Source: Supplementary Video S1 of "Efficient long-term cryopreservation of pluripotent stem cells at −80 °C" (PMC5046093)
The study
The authors freeze human and porcine pluripotent stem cells in DMSO medium with or without the polysaccharide Ficoll 70, store them at −80 °C or in liquid nitrogen, and test survival, growth and pluripotency after thawing.

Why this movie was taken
It is part of the test of differentiation capacity after storage. H1 human embryonic stem cells (WA01) kept at −80 °C in Ficoll 70 medium were thawed, grown on Matrigel and put through a commercial cardiomyocyte differentiation kit: medium A for 2 days, medium B for 2 days, then maintenance medium for about 8 days. One field, apparently transmitted light, with no fluorescent marker described; the colours are not a reporter. The paper does not identify the dark central spot or the outer rim. There is no printed clock or scale bar; frame interval and playback speed are not stated, and many frames are repeats.

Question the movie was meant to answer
After storage, thawing and the cardiac differentiation protocol, does the living colony show any movement, and if so, where and with what timing?

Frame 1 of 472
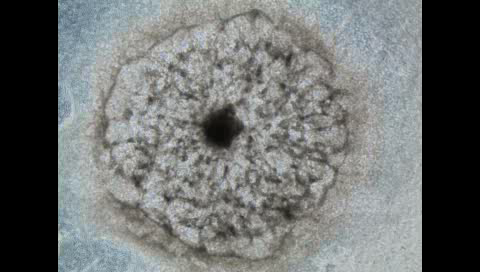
The system is a colony grown from H1 human embryonic stem cells that were stored at −80 °C in Ficoll 70 medium, thawed and taken through a cardiac differentiation kit. Such protocols generally steer pluripotent cells through mesoderm to cardiac progenitors and then cardiomyocytes; the exact signals in these media are not given. In other cultures, young human cardiomyocytes assemble sarcomeres and depolarise spontaneously. Each action potential lets calcium in, the sarcoplasmic reticulum releases more, and actin and myosin shorten the cell. Gap junctions pass the excitation on, so coupled cells contract together and tug on non-contracting neighbours. Rhythmic movement would therefore test survival, cardiac fate and working electrical coupling all at once.

Here the cells form a cohesive, roughly round mass with a lobed border, surrounded by a more diffuse outer zone. Uneven light transmission through the mottled interior suggests tissue of varying thickness, probably layered or folded. The opaque centre could be densely piled cells, or dead cells and debris; without a marker its identity stays open. The tissue is evidently intact, but one still cannot show whether it is beating, relaxed or contracted, or which cells are cardiomyocytes. This frame serves as the positional reference for any later displacement.

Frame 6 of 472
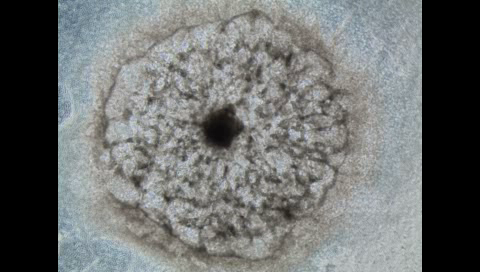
The colony is already moving, though only slightly, so it is not at rest even in these first frames. By frame 6 the flank on one side of the peaked border lobe slides outward, while the lobe itself and the margin joining it to that flank slide inward, each by about two to three thousandths of the colony's radius. The far border and the opaque centre hold their places, so the movement belongs to the tissue and not to the stage. The crisper texture is a separate matter and probably reflects the video settling after its first frame.

Opposite motion in adjoining tissue would fit one group of cells letting go while its neighbour begins to shorten. In cardiomyocytes generally, release follows when calcium is pumped back into the sarcoplasmic reticulum and out of the cell, and shortening begins when the next cells depolarise and release theirs. The shift is small and most of these frames repeat one another, so a handover of contraction is only a guess here, and passive settling of the tissue cannot yet be ruled out.

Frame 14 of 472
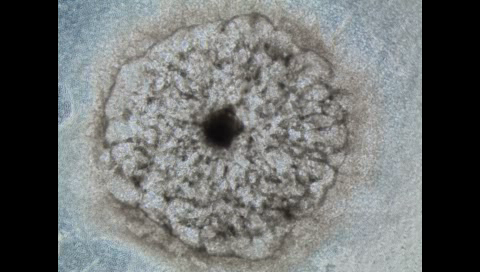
One sector of the colony now contracts while the flank beside it lets go, as if contraction is being handed along the margin. The peaked lobe of the border flattens and draws inward by nearly 1% of the colony's radius between frames 6 and 14, and the cell clusters between it and the opaque centre shift the same way. Over the same frames the neighbouring flank slides outward by a similar, somewhat smaller amount. The opaque centre and the far border stay put, so stage drift or whole-field refocusing cannot explain it. Dark clusters on the lobe's shoulder smear, probably through motion or local tilting out of focus.

The slight opposed motion at frame 6 was thus the start of a real change. Calcium-triggered actin–myosin shortening in cardiomyocytes would fit the lobe, and elastic recoil after calcium removal would fit the flank. Either could still be towed by the other. A single handover shows neither rhythm nor cardiac identity; a return of the lobe and repetition would strengthen the case.

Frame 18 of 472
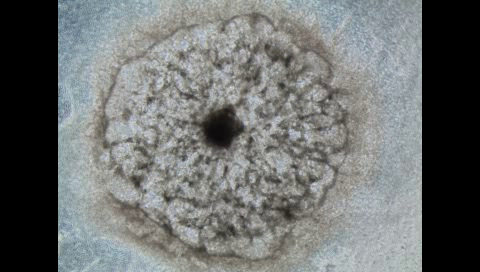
The contraction is spreading along the margin: the lobe is close to its full inward position, and the next tissue on the side away from the recoiling flank now begins to shorten. The images repeat until frame 18, when the lobe has moved only a little further in while the margin beyond it has been drawn inward by about half a percent of the colony's radius. The lobe's shoulder clusters, smeared at frame 14, are better resolved, so its cells have probably slowed. The flank on the other side keeps easing outward. The opaque centre and the far border hold their positions.

Mechanical activity is therefore passing from flank to lobe to the next marginal cells. Gap-junction spread of an action potential through coupled cardiomyocytes, each releasing calcium and shortening in turn, would produce this order. Passive towing by the lobe is still possible, since tissue attached to it would also be pulled. The lobe has not yet recoiled, so a full beat cycle and rhythm are untested.

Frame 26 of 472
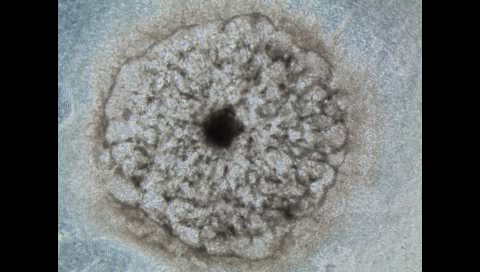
The contraction has moved into the tissue next to the lobe, where rounded cell groups along the border shorten and crowd together. The group nearest the lobe shifts along the margin away from it by frame 22. By frame 26 the patch beyond it looks narrower, the dark seams between groups are heavier, and the next rounded group has a more domed edge. The lobe stays drawn in and has only just begun to ease, while the flank on its other side has almost fully recoiled. The opaque centre and far border stay put.

The order is now flank, lobe, neighbouring groups, which is a front travelling one way along the margin. Rebound of the lobe pushing on soft neighbours is an unlikely cause, because the lobe is still drawn in when they peak. Excitation passing through gap junctions into adjoining cardiomyocytes fits better, although neither voltage nor calcium is measured. The contracted stretch spans about a quarter of the rim, so cells ahead of the front are still relaxed while those behind it recover. The lobe has not regained its starting shape, so its full cycle is still undemonstrated.

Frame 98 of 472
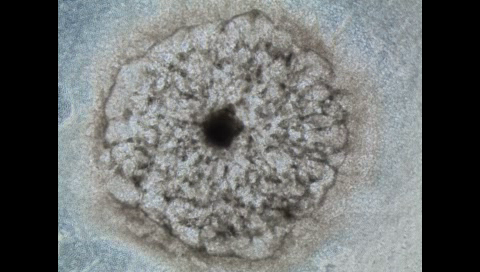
The contraction has travelled right round the opaque centre, while the lobe has recoiled and rested. After frame 26 the shortening leaves the lobe's neighbours and sweeps along the rim: the side opposite the lobe contracts at about frames 50–69, the distant margin beyond it at about 70–85, and the flank on the lobe's other side from about 86. That flank was also contracted in the first frames, so the front returns to it after roughly 90 frames. The lobe has risen back to its peak and its shoulder clusters have moved outward, which argues against contracture. At frame 98 the tissue joining flank and lobe is already being drawn in.

So the quiet of the lobe between frames 73 and 98 is local relaxation, not rest of the colony: some sector is contracted in every frame. A front that circles without pause suggests re-entry, in which excitation keeps meeting tissue that has just recovered. Rings of human stem-cell-derived cardiomyocytes sustain such circulating waves for weeks (PMC7070090). The opaque centre may act as the inexcitable obstacle, but only motion is seen here.

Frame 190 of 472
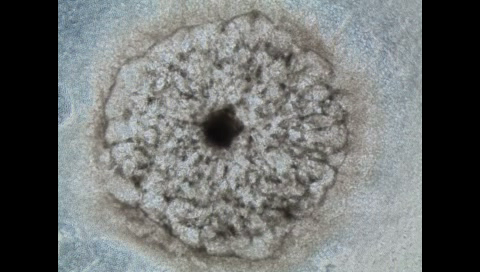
The colony is circulating its contraction continuously, and a local relaxation must not be taken for rest. A second lap repeats the first: the lobe is drawn in at about frames 106–121, the far side at 138–157, with the same direction and about 92 frames per turn. From about frame 158 a turn takes only about 12 frames. In the stretch from 165 to 190 the marginal groups beside the lobe contract near 162–165, 170–173 and 182–185, the distant margin near 174 and 186, and at frame 190 the flank on the lobe's other side is drawn in while those groups are relaxed.

The sudden, roughly eightfold change occurs from one distinct image to the next, and the contracted arc stays at about a quarter of the rim. Real acceleration of that size would be expected to shorten recovery and change the wave's shape, so a change of playback speed is more likely. With about three distinct images per turn, the direction cannot be read securely in this fast stretch. The tissue returns to the same shape after every pass, without lasting contracture or damage, as expected of a re-entrant wave in coupled cardiomyocytes.

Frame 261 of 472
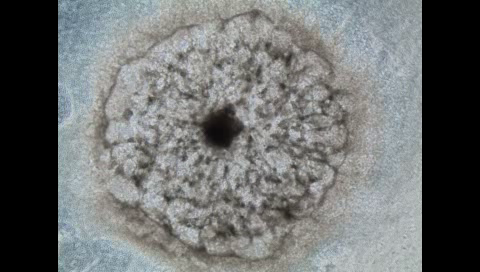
The colony completes another lap of its circulating contraction, passing through the same marginal cell groups that crowded together at frame 26. The fast laps continue to about frame 240. Then a turn takes about 20 frames and its order can be followed again: the flank is drawn in at 241–244, the lobe at 245–248, the small groups beside it squeeze together at 249–252 with thickened seams and a domed neighbour, and the margin beyond follows at about 253. The distant margin contracts at 257–260, when those groups are already back at rest, and the flank is contracted again at 261. The opaque centre stays put.

Each twitch at one place is therefore one passage of a wave around the rim, in the same sense as the first laps. Return to an identical outline fits repeated calcium-triggered actin–myosin shortening, with excitation conducted from cell to cell and elastic recoil behind the front. Neither calcium nor cell identity is measured. The twitch is briefer than the frame 10–26 episode in proportion to the shorter turn, as a change in playback speed would produce.

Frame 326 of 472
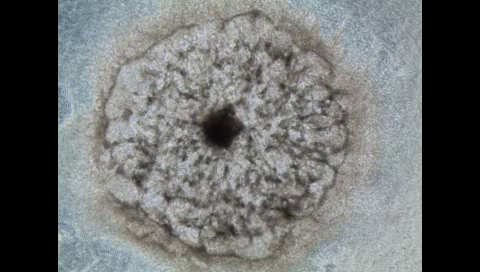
The contraction keeps circling, and the marginal groups beside the lobe twitch again within this interval. They shorten near frames 273, 293 and 313, one pass per lap. In the closely followed stretch the distant margin contracts at 305–308 and the flank at 309–312. The lobe and its neighbouring groups follow at 313–316, when the seams thicken and the larger group's edge domes outward. The next margin is drawn in at 317–320, and by 325 the front is back at the distant margin. At frame 326 the lobe and its neighbours are relaxed because the front is on the other side of the colony, not because the colony is quiet.

The lobe's neighbours therefore follow every lap, so there is no sign that excitation fails to reach them. Successive passes come about 20–24 frames apart, a fairly steady cycle given that most images are held for several frames. A closed conduction loop explains why one sector hands over to the next without a pause; a separate pacemaker would have to restart exactly as each lap ended. The unchanged architecture shows that each contraction is elastically reversed, without lasting contracture or visible damage.

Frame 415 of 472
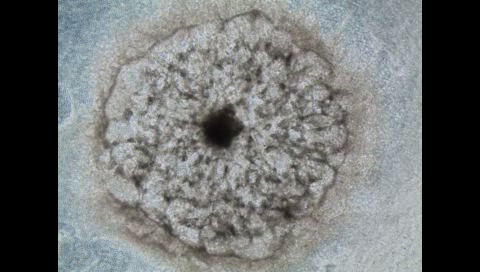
The contraction wave makes three further passes through the marginal groups beside the lobe, near frames 341, 369 and 397, and each leaves the same resting architecture. The last can be followed in order: the flank is drawn in at 389–392, the lobe at 393–396, and the neighbouring groups, starting with the nearest at 393, peak at 397–400. Their seams thicken and the larger edge rounds up; they ease at 401–404 and have recovered by 405. The margin beyond peaks at about 401, the distant margin at 409–412, and by 413–415 the flank is contracted again. The opaque centre holds its place.

This stereotyped order, always in the same sense, is what a re-entrant wave in an excitable, coupled tissue would give. Each passing front probably triggers calcium release and actin–myosin shortening, reuptake ends it, and the tissue recovers in time for the next lap. The relaxed groups at frame 326 were simply between passes. Full recovery argues against contracture or damage. Passes are 24–32 frames apart, so the rhythm is repetitive but uneven. Repeated images leave open whether that unevenness is biological, and cell identity remains inferred.

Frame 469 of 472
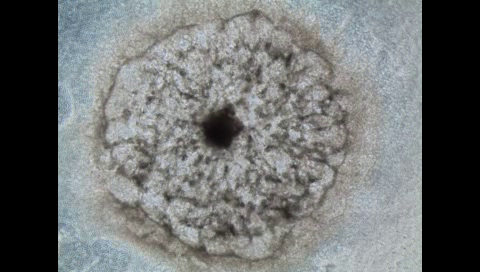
The wave makes two more laps, and the marginal groups beside the lobe contract near frame 421 and again at 457–460. In the last lap the flank is drawn in at 445–448, the lobe at 453–456, and the small groups next to it squeeze together at 457–460, with darker seams and a rounded neighbouring edge. These groups ease by 461, as tissue further along the margin becomes contracted, darker and blurred at 461–464. At 465 the front has moved on, and by 469 the distant margin is fully contracted while the lobe's side is relaxed. The opaque centre again stays put.

The lag along the margin is therefore conduction-like spread in the established direction; passive rebound would not carry it on to the far side. Passes at 397, 421 and 457 are 24 and 36 frames apart, so the cycle repeats without being perfectly even in this video. The movie ends with the wave still circulating. A sustained circulating contraction strongly suggests cardiomyocytes that survived storage and differentiation and are coupled into a conducting tissue, although no marker here confirms their identity.

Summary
The colony behaves as one excitable, coupled tissue in which a single wave of contraction circles the opaque centre throughout the movie. At any moment about a quarter of the rim is drawn inward, by roughly 1% of the colony's radius, while the rest is recovering or relaxed; no frame shows the whole rim at rest. The order is always flank, peaked lobe, neighbouring rounded groups, opposite side, distant margin and flank again, clockwise as displayed. The flank is already contracted in the first frame, the lobe follows at 10–18, its neighbours at 22–34, the opposite side at 50–69 and the distant margin at 70–85. The next lap repeats this 92 frames later.

A turn then takes about 12 frames (about 158–240) and afterwards 20–36, about 26 on average, giving roughly 18 laps in all. Each sector recovers its outline after every pass, with no tearing or contracture. The opaque centre moves no more than about a third of a pixel, against a pixel or more at the rim. The likely mechanism is calcium-triggered actin–myosin shortening in coupled cardiomyocytes, though no marker shows this.

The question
The movie answers the question for movement: the living colony moves throughout, mostly in the ring of tissue between the opaque centre and the lobed border, and hardly at all at the centre. The timing is a rotating sequence, not one synchronous beat: each place contracts once per turn, and neighbouring places follow in a fixed order. True rate and conduction speed remain unknown, because frame interval, scale and playback speed are not given and most images are repeats. Spontaneously active, electrically coupled cardiomyocytes are the best explanation after storage. One unlabelled colony without an unfrozen control cannot establish cell identity, differentiation efficiency or any benefit of Ficoll.

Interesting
1. The circulating contraction looks like re-entry. Rings of human stem-cell-derived cardiomyocytes around a pillar sustain spontaneous circulating waves (PMC7070090), spontaneous re-entry also occurs in neonatal rat cardiomyocyte monolayers (PMC4452796), and rotating waves tend to pin to inexcitable or heterogeneous regions (PMC10604593). The opaque centre could be such an obstacle. I am confident of the rotation and fairly confident of re-entry, but unsure of the centre's role. Voltage or calcium mapping, and cutting the ring or blocking gap junctions, would test it.

2. The turn shortens abruptly from 92 to about 12 frames, then lengthens to about 26, while the contracted arc stays near a quarter of the rim. Changed playback speed explains this best; a real change would probably alter the wave's shape. Timestamped raw frames would decide.

3. Re-entry is an arrhythmia-like pattern, so "beating" here shows excitability and coupling but not a normal pacemaker rhythm. Whether storage, colony shape or the differentiation kit favours it is unknown. Unfrozen colonies filmed the same way, with troponin T and connexin 43 staining, would tell.

